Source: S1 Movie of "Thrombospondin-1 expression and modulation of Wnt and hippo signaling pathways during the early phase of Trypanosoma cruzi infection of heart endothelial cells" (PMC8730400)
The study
The authors expose cultured heart endothelial cells from wild-type mice and from mice lacking thrombospondin-1 to Trypanosoma cruzi, the parasite that causes Chagas disease. They measure Wnt and Hippo pathway proteins in the first hours, and test how a Wnt pathway inhibitor affects infection.

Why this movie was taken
It is a supporting check on the infection model, separate from the signalling measurements. It films mouse heart endothelial cells (MHEC) infected with T. cruzi. The only visible channel is green, most likely GFP made by the parasites (Tulahuen strain, clone MMC 20A); the caption does not name the marker. Host cells are not separately labelled in the frames. Single panel. Host genotype, microscope, time since infection, frame interval and scale are not stated for this movie, and no clock or scale bar is seen in the frames provided.

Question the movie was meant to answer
What do T. cruzi parasites associated with an infected heart endothelial cell do over time, in position, shape and movement?

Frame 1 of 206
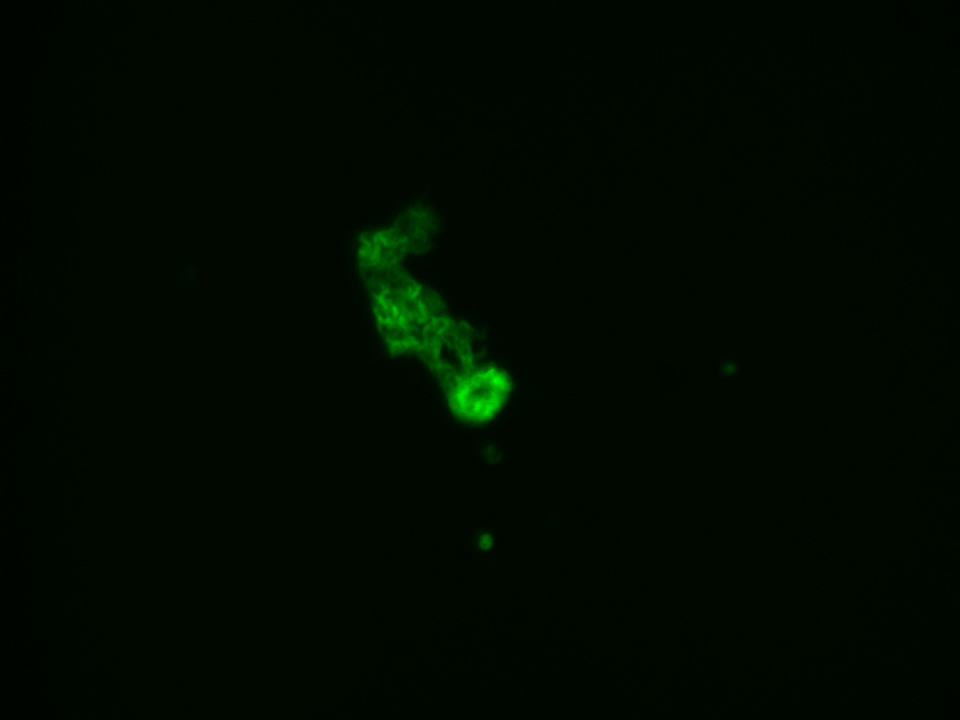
The frame probably shows a heart endothelial cell late in *Trypanosoma cruzi* infection, packed with parasites whose GFP makes them visible while the host itself stays dark. In the known cycle, motile trypomastigotes invade, escape their vacuole into the cytosol and become round amastigotes with only a short flagellum. These divide repeatedly for several days, then elongate back into flagellated trypomastigotes that burst the cell and spread infection. In the heart, endothelial cells are among the first barriers that blood-borne parasites meet.

Here the parasites crowd into a bent, elongated mass that probably follows the host cell's outline, though more than one cell could be involved. Many look slender and curved, which suits trypomastigotes or forms becoming them better than round amastigotes. Such a load implies several rounds of division, so this is probably days after invasion, beyond the early signalling window the study measures. At one end the parasites pack into a bright ring around a dimmer centre, perhaps skirting a nucleus or lining a rounded part of the cell. The few small isolated bodies could be free amastigotes, rounded parasites or debris.

One frame cannot show motility; the movie will test whether these parasites move, stay confined or leave.

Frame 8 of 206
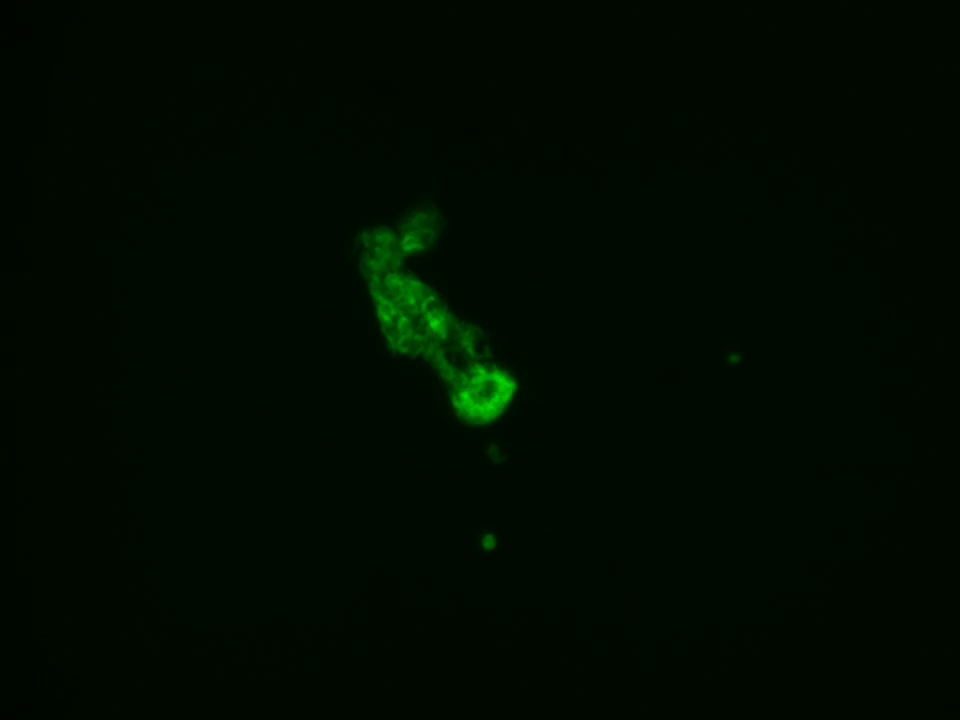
The parasites are actively rearranging inside a boundary that still holds them. From frame to frame the slender, curved bodies in the broad middle of the mass change position and orientation, yet the overall outline barely moves and none is seen escaping. Whole-cell drift would carry the pattern along intact, so this reshuffling supports motile, flagellated forms, probably trypomastigotes or late intermediates. Amastigotes, with their very short flagellum, would not be expected to swirl like this. The host's plasma membrane probably still encloses them, though it isn't labelled; in Vero cells, trypomastigotes churn intensely inside a membrane that stays intact until exit (PMC8262949).

In the rounded end, the dim centre partly fills with parasite signal and then reopens. That weakens my suggestion of a nucleus being skirted: parasites may be circulating through or over this space, although a focus shift could contribute. At the opposite end, a bundle of parasites lines up beside a narrowing between two lobes, probably a local rearrangement.

The isolated body nearest the mass is bent like a hook and changes its curve in place, so it may be a free, tethered trypomastigote. The middle one stays compact and still, while the most distant jiggles by about its own width without clear swimming. Without a frame interval, speeds cannot be judged.

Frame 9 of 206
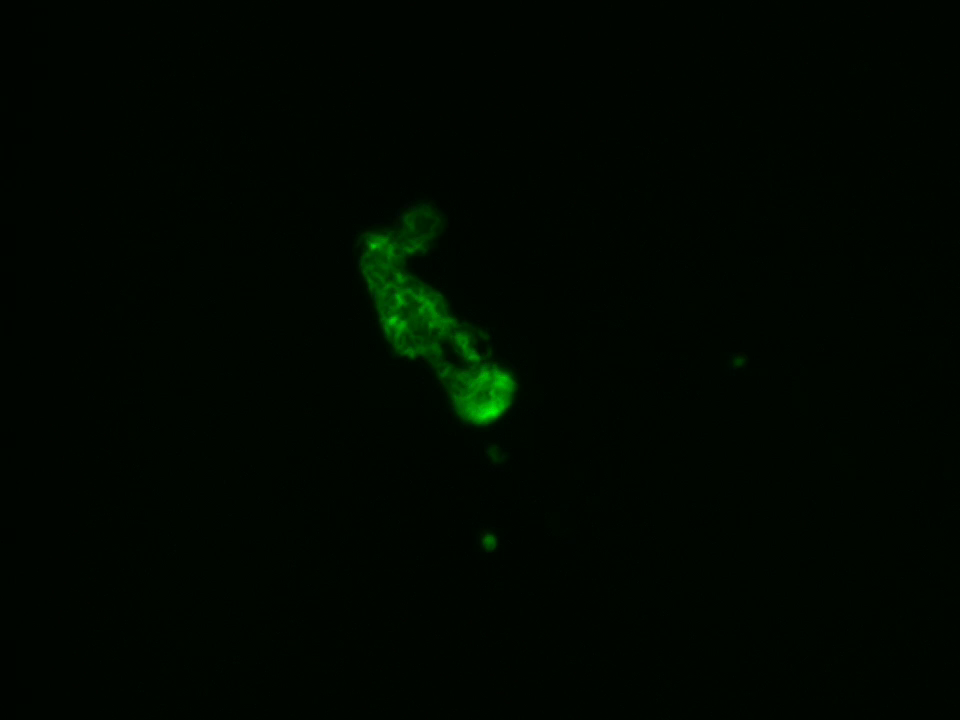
The parasites keep churning inside the host, and one frame step is enough to replace most of their arrangement. The bundle beside the narrowing has dispersed, leaving that end lobe as a faint ring around a dim middle. In the bright rounded end, curved streaks now cross most of the space that was open, so this hollow is probably a temporary gap in the swarm rather than a fixed nucleus, though a slight focus change could add to the difference. Because the pattern turns over between samples, individual parasites cannot be followed.

The region joining the rounded end to the broad middle now holds a dense cluster flanked by dark gaps, with a thin arc along its outer side. Parasites may be lining the host membrane there, while the gaps could be host organelles, vacuoles or simply unoccupied cytoplasm. The overall boundary still holds, and no parasite visibly escapes; the isolated bodies stay nearly in place.

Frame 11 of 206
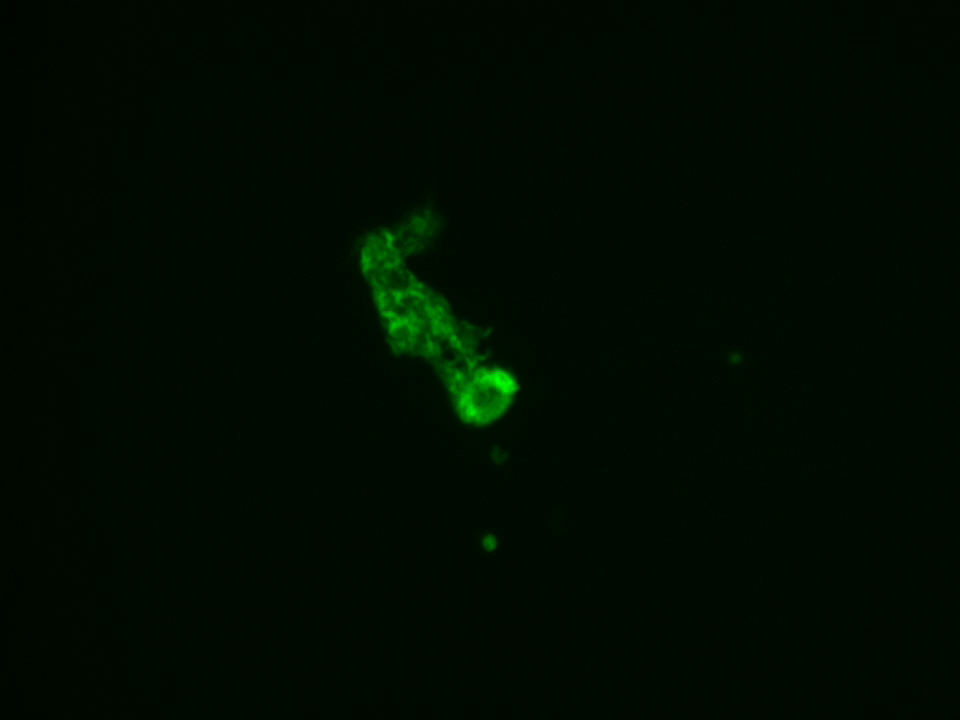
The parasites in the rounded end have moved back against its rim. Over two frames the streaks crossing its middle cleared, first to a small gap and then to a broad dim centre, with the strongest GFP signal along the outer edge. Because this hollow has now reopened in the same place, my last note dismissed a fixed obstacle too readily: parasites may pass over or under a nucleus or vacuole. Alternatively, they may simply collect along the wall, as confined swimmers often do.

In the joining region, the dense cluster has broken into a loose mesh with smaller gaps, and the thin arc on its outer side has given way to short, pointed projections. These are probably parasite ends or flagella pressing against the host membrane, although thin host extensions filled with parasites are possible. No parasite is seen detaching there. The far lobe has also lost its ring, so the swarm is rearranging along the whole cell while remaining confined.

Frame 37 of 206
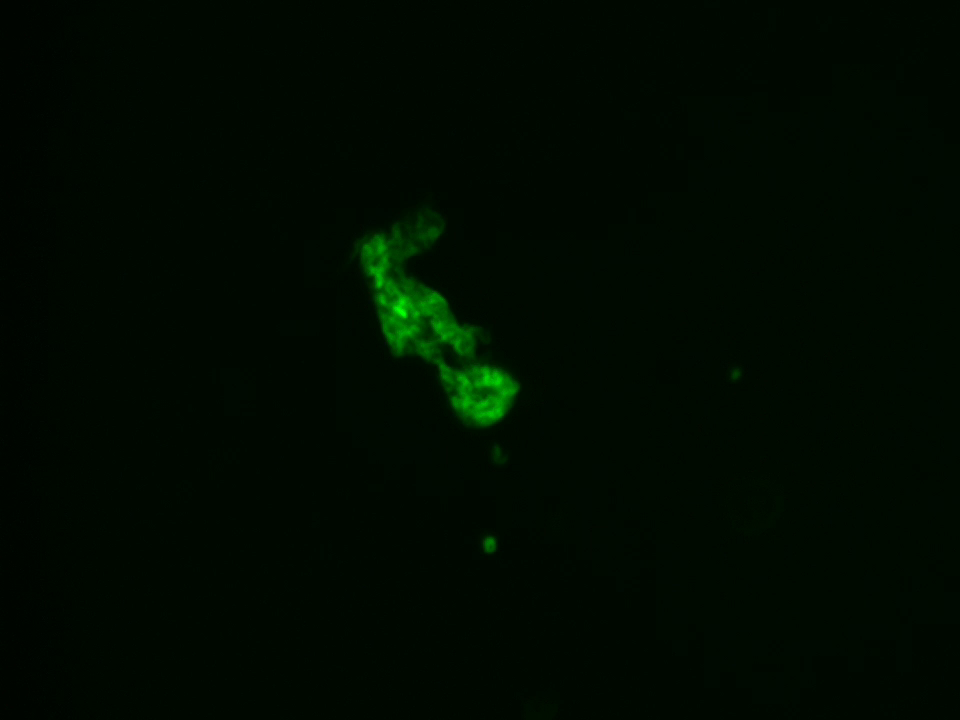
The swarm is still churning inside its boundary, but the parasites are now being parted where the rounded end joins the broad middle. Small gaps there merge into one opening that persists and widens, finally leaving a single thin strand of GFP signal between the two regions. Parasites may be shifting out of this neck into either side, or an unlabelled organelle or vacuole may be displacing them; the host need not be pinching apart.

The rounded end's hollow persists at every sampled moment but shrinks as parasites spread more evenly. This favours a lasting obstacle that parasites can pass over, such as a nucleus, though wall-following swimmers still fit. The side projections curl and then draw into a blunt lobe, and fine hair-like extensions appear at the outer bend, probably flagella or parasite tips pushing outward, or thin host fibres. None detaches.

The most distant isolated body wanders back and forth over about two of its own lengths while the others stay put, so it is probably loosely tethered or jostled rather than swimming.

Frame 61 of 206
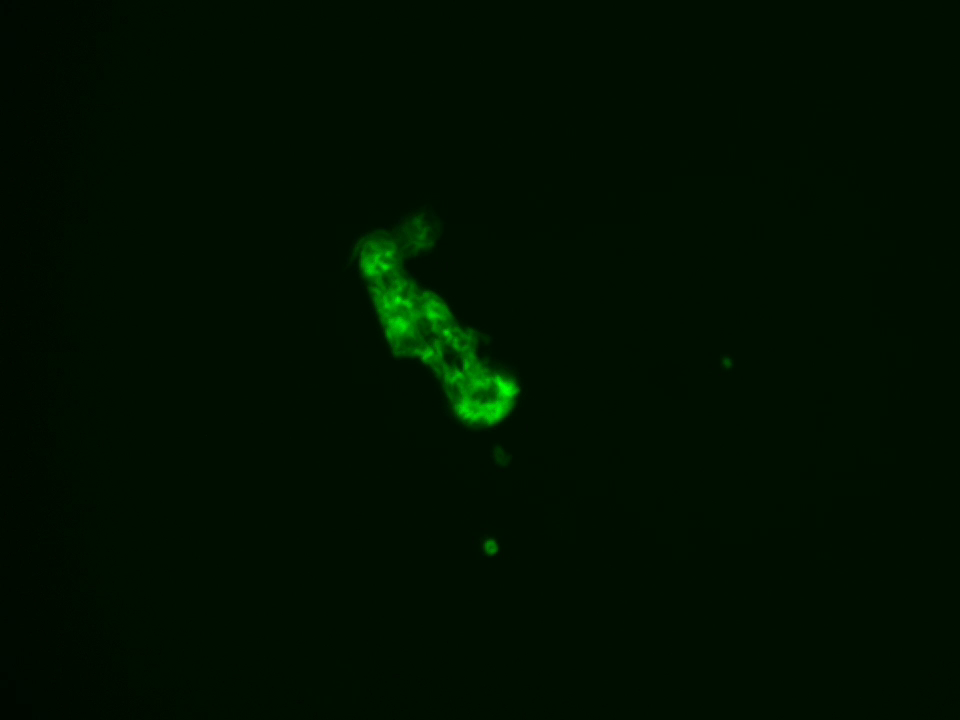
The parasites have bridged the neck again: the single strand left between the rounded end and the broad middle is joined by a second along the other side, and later a loose mesh of GFP signal crosses the opening. This makes host pinching less likely and favours parasites shifting through shared cytoplasm. A gap in the neck is still there at each moment, but it changes shape, so it may be a deformable vacuole or space that parasites skirt, or simply a sparsely filled patch.

The rounded end's hollow narrows and reopens in the same place, ending broad with dense signal along its outer rim. That fits either a lasting obstacle or swimmers gathering at the wall. The far lobe stays faint. Its link to the bend thins midway and then fills again, so parasites are probably still passing to and fro there rather than abandoning the lobe.

Fine hairs at the bend keep their position, and a side projection curls and shrinks back, but no parasite is seen detaching. The distant body keeps wandering back and forth around the same spot, which fits passive jostling on a loose tether.

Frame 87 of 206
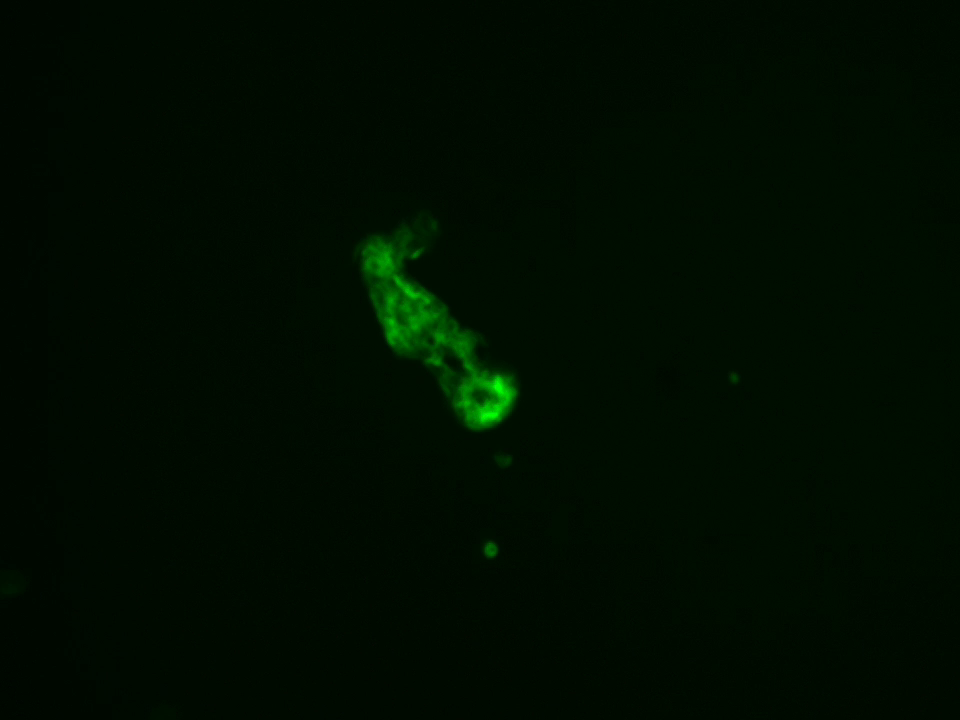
The parasites keep rearranging inside the same confined mass, and its two main gaps now keep coming back in the same places. The hollow in the rounded end is soon narrowed by streaks reaching into it, then reopens while the dense signal around it shifts, ending smaller and rounder. The neck's opening remains throughout, although the strands beside it thicken, thin and reconnect. This favours soft obstacles, such as a nucleus or vacuoles, that parasites squeeze around or pass over, but nothing here labels them, and wall-following could still shape the rounded end.

Near the bend, parasites line up as long streaks along the inner edge of the broad middle, probably guided by the host membrane. A short, bright body appears at the base of the faint far lobe, perhaps one parasite turning into focus; it is not seen leaving.

The nearest isolated body keeps its hooked form but opens and closes its curve without travelling far, so it is probably a tethered parasite flexing. A very faint, blurred body also appears and shifts far from the mass, but its origin is unclear and cannot be taken as escape.

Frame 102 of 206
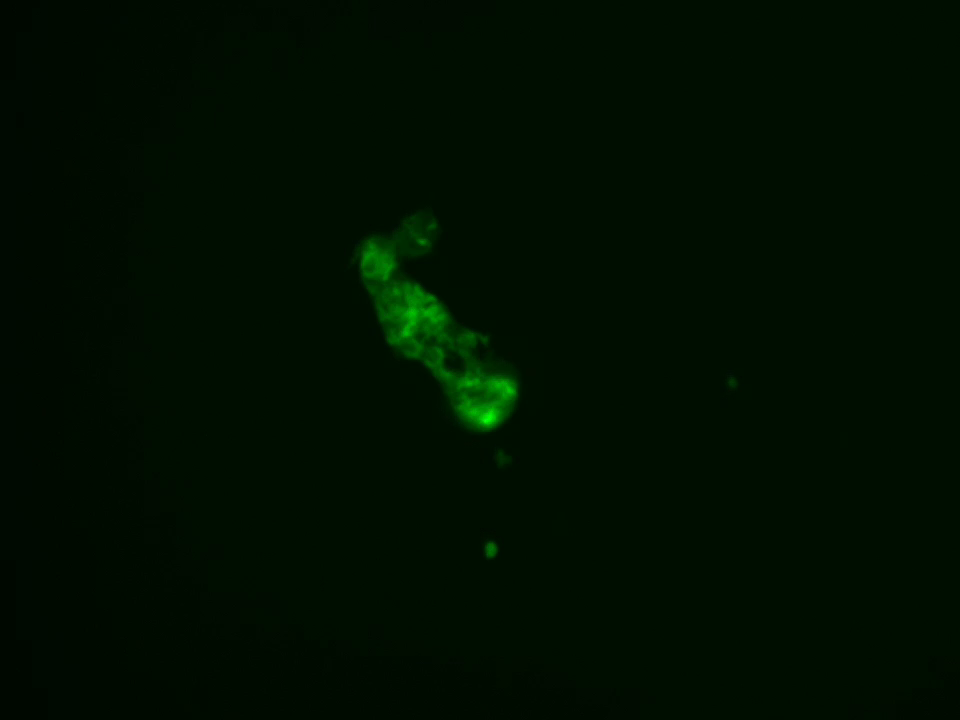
The parasites have moved back across the hollow in the rounded end, while keeping the neck's opening clear. The hollow first widens, then dims and fills with a mesh of GFP signal, leaving the densest crowd at the outer pole. That weakens my view of it as a lasting feature: it may be a gap that swimmers make and refill, or an obstacle they cross above or below. The neck's opening ends smaller and rounder but never closes, so a vacuole or other soft organelle is more plausible there.

In the far lobe, short, bright bodies now change place and angle inside a faint rounded outline. They are probably single motile parasites in a sparsely filled pocket of host; the surrounding haze could be out-of-focus parasites or leaked GFP.

The nearest isolated body keeps changing shape, becoming three-pronged, without leaving its spot, which fits a tethered, flexing parasite. The mass still holds its boundary, and no parasite visibly escapes.

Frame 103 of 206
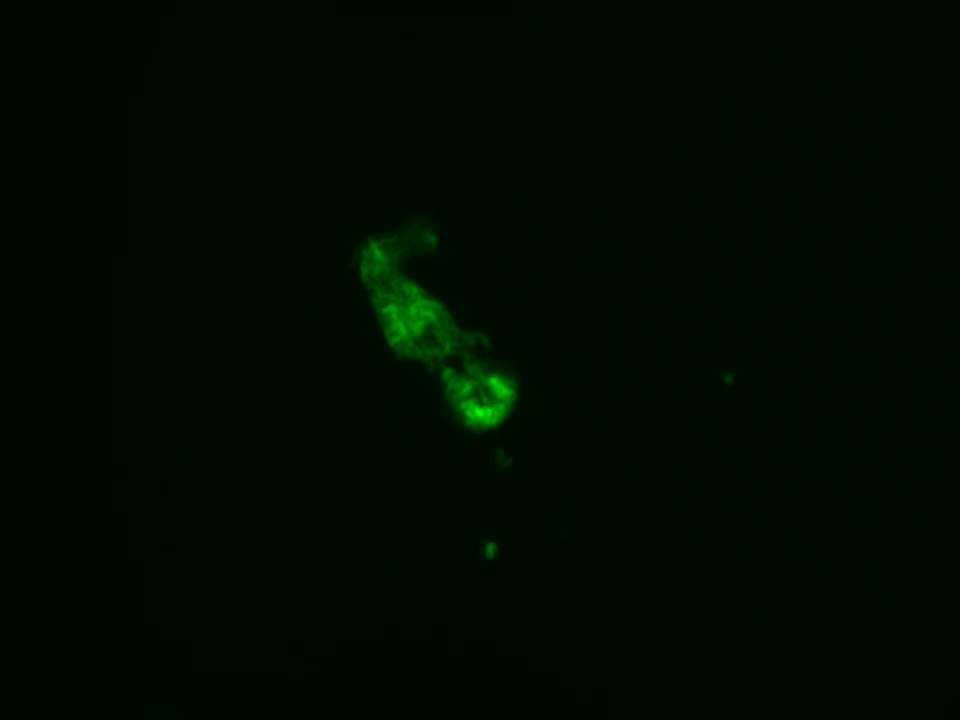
The parasites look rearranged along the whole mass in one step, but part of this is probably a change of focal plane. The far lobe blurs and loses its rounded outline just as slender, curved parasites elsewhere become crisper. That sharper view shows the broad middle as a tangle of elongated bodies, further supporting trypomastigotes or late intermediates over round amastigotes.

In the rounded end, the dense crowd at the outer pole gives way to separate bundles along the rim, with a few streaks pointing into a dimmer centre. The hollow's filling in my last note may therefore partly reflect depth, so it is weaker evidence against a lasting obstacle.

At the neck, the strand along one side is interrupted, leaving the gap open to that edge while parasites still bridge the other. They may have moved off or lie at another depth; host rupture isn't shown, and no parasite is seen escaping. The nearest isolated body stays in place, now bent into a V, still consistent with tethered flexing.

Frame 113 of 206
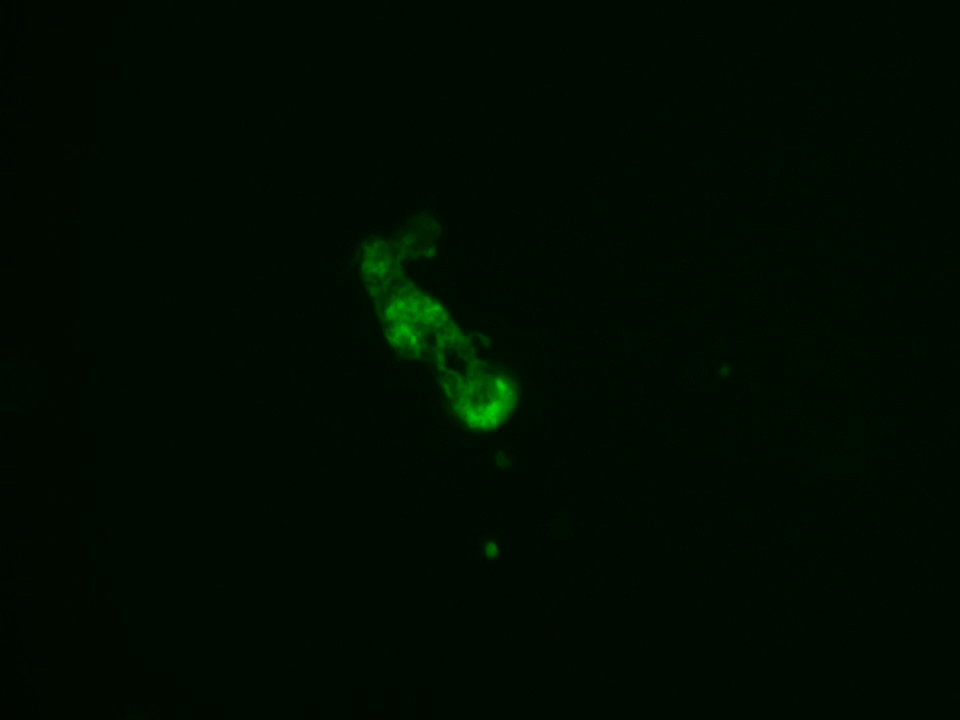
The parasites have thinned out along the neck while crowding on both sides of it, still inside the same boundary. The gap there stays round at first, then lengthens and widens, ending framed by thin, kinked strands of GFP signal on both sides. The strand that was interrupted earlier is bridged again, so that break was probably a temporary absence of parasites, or one of focus, rather than host rupture. A vacuole remains possible, but the changing outline also suits a sparsely filled space that parasites thread around.

In the broad middle, the even tangle gathers late and abruptly into dense clumps, leaving a dimmer stretch toward the bend. In the rounded end, the separate bundles merge into a crescent against the outer wall, which fits confined swimmers collecting there.

The far lobe regains its faint rounded outline. The side projection curls into a hook without detaching. The nearest isolated body keeps changing shape in place, while the most distant one still jiggles around its spot; no parasite is seen escaping.

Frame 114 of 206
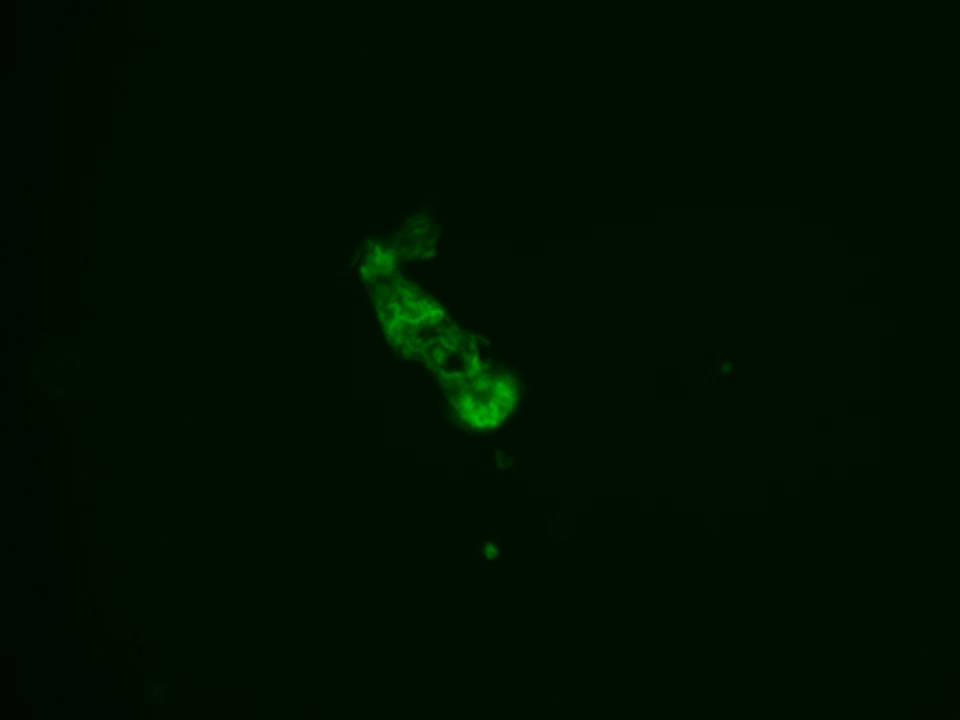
The parasites in the broad middle now resolve as a mesh of thin, winding bodies, where one frame earlier they formed dense clumps. Part of this is probably a change of focal plane, because streaks sharpen in the far lobe and the bend's hairs become clearer at the same moment. The abrupt clumping in my last note may therefore have been partly blur rather than true gathering.

The far lobe's haze now breaks into several slender streaks, which favours parasites lying out of focus over leaked GFP and suggests that pocket is fuller than I thought.

Parasites still border the neck's opening, which keeps its position but ends more compact, with denser strands beside it; a soft obstacle or a sparsely filled space both remain possible. In the rounded end, the crescent becomes patchier around a smaller dim centre. The side hook gives way to pointed projections, probably moving parasite ends or flagella. The nearest isolated body flexes in place, and no parasite is seen escaping.

